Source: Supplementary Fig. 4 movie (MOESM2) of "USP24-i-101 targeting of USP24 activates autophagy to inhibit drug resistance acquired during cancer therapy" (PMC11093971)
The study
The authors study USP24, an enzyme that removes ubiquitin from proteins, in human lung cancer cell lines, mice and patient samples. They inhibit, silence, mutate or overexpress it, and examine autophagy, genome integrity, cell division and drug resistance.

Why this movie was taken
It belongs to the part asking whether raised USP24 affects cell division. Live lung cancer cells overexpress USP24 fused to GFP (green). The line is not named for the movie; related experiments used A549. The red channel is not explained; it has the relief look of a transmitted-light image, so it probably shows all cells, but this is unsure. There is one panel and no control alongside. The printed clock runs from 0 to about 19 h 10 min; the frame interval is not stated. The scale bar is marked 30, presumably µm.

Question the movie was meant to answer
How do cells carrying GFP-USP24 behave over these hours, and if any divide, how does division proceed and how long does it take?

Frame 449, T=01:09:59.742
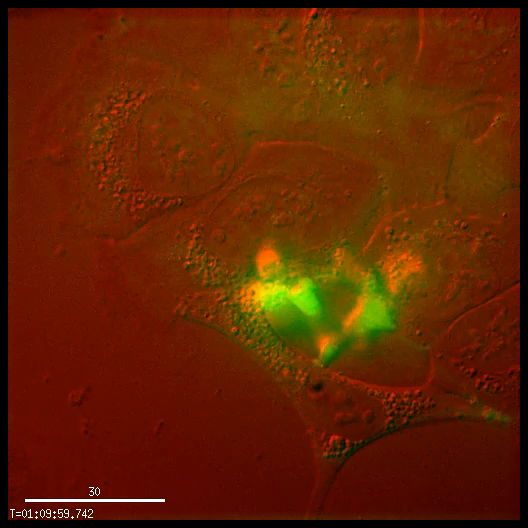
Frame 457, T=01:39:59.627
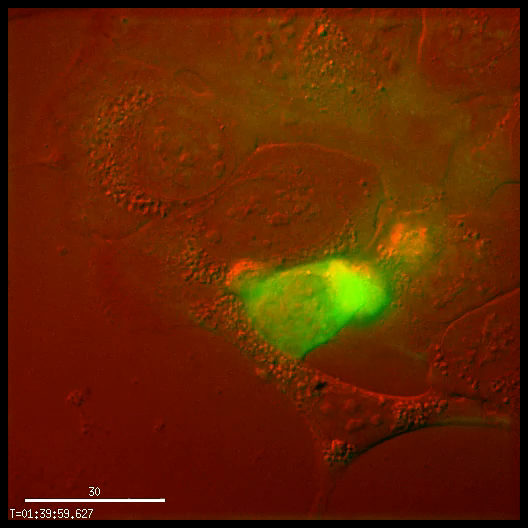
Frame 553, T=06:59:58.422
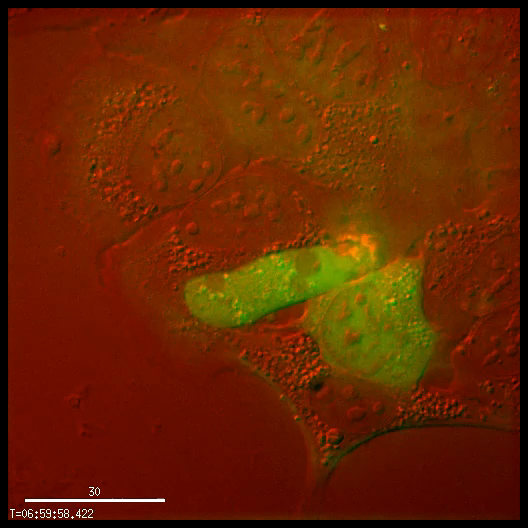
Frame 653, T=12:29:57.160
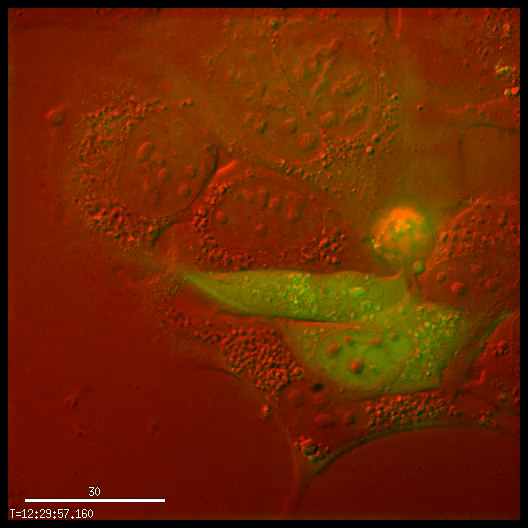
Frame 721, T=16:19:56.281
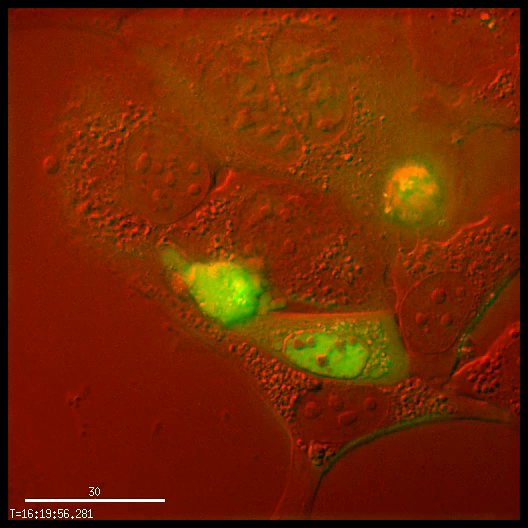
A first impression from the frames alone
GFP-USP24 reverses from nuclear exclusion to nuclear enrichment after the abnormal division. Seen: the mother nucleus held roughly half the cytoplasmic signal for hours. The daughter's nucleus excludes the fusion at 2:30, matches the cytoplasm by about 4:40 and is clearly brighter from about 13:50, with nucleoli still dark. The rise comes hours after nuclear reassembly, so trapping during mitosis does not explain it. Known: a fusion of about 320 kDa cannot diffuse through intact pores. Inference: regulated import, blocked export or cleavage into a nuclear-binding GFP fragment could each be part of a stress or DNA-damage response. Nuclear compaction or a leaky envelope could contribute.

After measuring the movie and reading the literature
Tagged USP24 shifts into one daughter's nucleus
In one daughter of one faulty lung cancer cell division, fluorescent USP24 went from dimmer in the nucleus than beside it to clearly brighter over about ten hours, with a shrinking nucleus accounting for much of the late brightening and the cause untested.

What decides the cause is missing: there is no GFP-only cell, damage marker, envelope reporter, blot or second movie. What follows is one division, two daughters.

In the mother GFP-USP24 is mainly cytoplasmic, with nuclear signal 0.49-0.76 of bright cytoplasm. It stays round for many hours and divides with violent blebbing. In the larger daughter the nucleus is at 0.71-0.79 of cytoplasmic patches at 3:20-5:47, about equal at 6:20-7:00, 1.2-1.4 at 8-9.5 h, dips to 1.1 at 11:50, and is 1.7-1.9 from 14 to 18 h. Nucleoli stay dark. The late enrichment is plain. The early exclusion is weaker: with cytoplasm on the right as reference it is only 0.95-1.02, with the thin lower edge it is above 1 from the start, and the bright sister lies over or against this cell until about 7 h.

Late brightening is not simple import. From 12:30 to 16:00 nucleoplasm rises 1.7-fold, but the nucleus loses about 40% of its projected area and its total signal does not change. Signal above cytoplasm steps up between 12:30 and 13:11, yet was as high at 10:38.

The sister was re-examined and corrects my first account. Its largest dark round body, holding a nucleolus-like grain, fills with GFP between two consecutive time points, 0.66 to 1.05, while smaller bodies beside it stay dark. This looks like one micronucleus rupturing. Others lose contrast by 8-9 h. So there is no synchronous gradual entry in both daughters, and envelope failure becomes a stronger rival for the main nucleus, although that nucleus changes more slowly and passes equality. The sister shows no enriched main nucleus and blebs, apparently dying, by 16:20.

The source paper uses the movie only for mitotic arrest and unequal segregation, and Figs 2-4 show no localisation in interphase. The nearest paper opened, from the same group, already reports USP24 entering lung cancer nuclei after UV, camptothecin and cisplatin, with three ATM-type sites important. Prolonged mitosis activates ATM after exit in another cell line. Joining these gives damage-linked entry as the leading explanation at about 35%, only narrowly ahead of envelope leakage (25%) and a freed GFP fragment (25%); geometry alone is about 12%.

What remains new is one live time course of a known translocation in an unusual setting. The next test is GFP alone and the ATM-site mutants, with an envelope reporter, in daughters of prolonged mitoses.

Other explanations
(1) Leaky or ruptured nuclear envelope plus retention: 25%, raised after checking. For: the sister's largest dark body, with a nucleolus-like grain, goes from 0.66 to 1.05 in about one 10-min step (6:13 to 6:20 on the interpolated clock) while its outline is still faintly visible and neighbouring bodies stay dark; this is best read as one micronucleus rupturing, so envelopes fail in this lineage at the very time the main nucleus nears equality. Against for the main nucleus: slower change, and enrichment beyond equality needs retention. (2) A freed GFP fragment: 25%. For: bright puncta grow in the cytoplasm. Against: pair total steady to 9:25; other sister bodies stay at 0.68-0.74 to 7:00, where a small diffusible fragment should also enter; late ratios need binding or geometry. (3) Geometry and compaction alone: 12%. For: flat nuclear total with about 40% less area; early result depends on reference; overlapping sister. Against: equality passed by 7:00, when no steady shrinkage is measurable (area is non-monotonic), and nucleolar contrast sharpens. (4) Mitotic trapping, focus, exposure, bleaching together: 3%.

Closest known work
Nearest: PMC8408266 (opened), same group: USP24 enters lung cancer nuclei after UV, camptothecin and cisplatin; GFP-USP24 localisation and site mutants tested after UV. Same: protein, tag, direction. Left as new: one live time course after a faulty mitosis without added damage. Its figure was not viewable here. PMC4389791 (opened): ATM and p53 activation after prolonged mitosis; USP24 not in passages read. PMC5454318 (opened): GFP-USP24 time-lapse in H1299, rounding and death, no nuclear shift in passages read. PMC7705756 (opened): USP24 stabilises bromodomain proteins. PMC6465242 and PMC8605325 (abstracts only): micronuclear envelope rupture.

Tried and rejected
My first reading that the sister's bodies filled gradually and in step with the main nucleus: withdrawn, because the largest fills in one step and the others later. Cytoplasmic loss by degradation from 3 to 9 h: not supported, pair total nearly steady. Sustained late import: not supported. Vacuoles as identity of the largest body: unlikely, nucleolus-like grain remains after filling. Sister's late bright 10-15 px body (141-174 against 96-113): unidentified, could be a micronucleus or an aggregate, not counted as a repeat. Saturation, background, focus. First automatic segmentation discarded. Absolute intensity against the mother avoided, as signal drops at the restart.

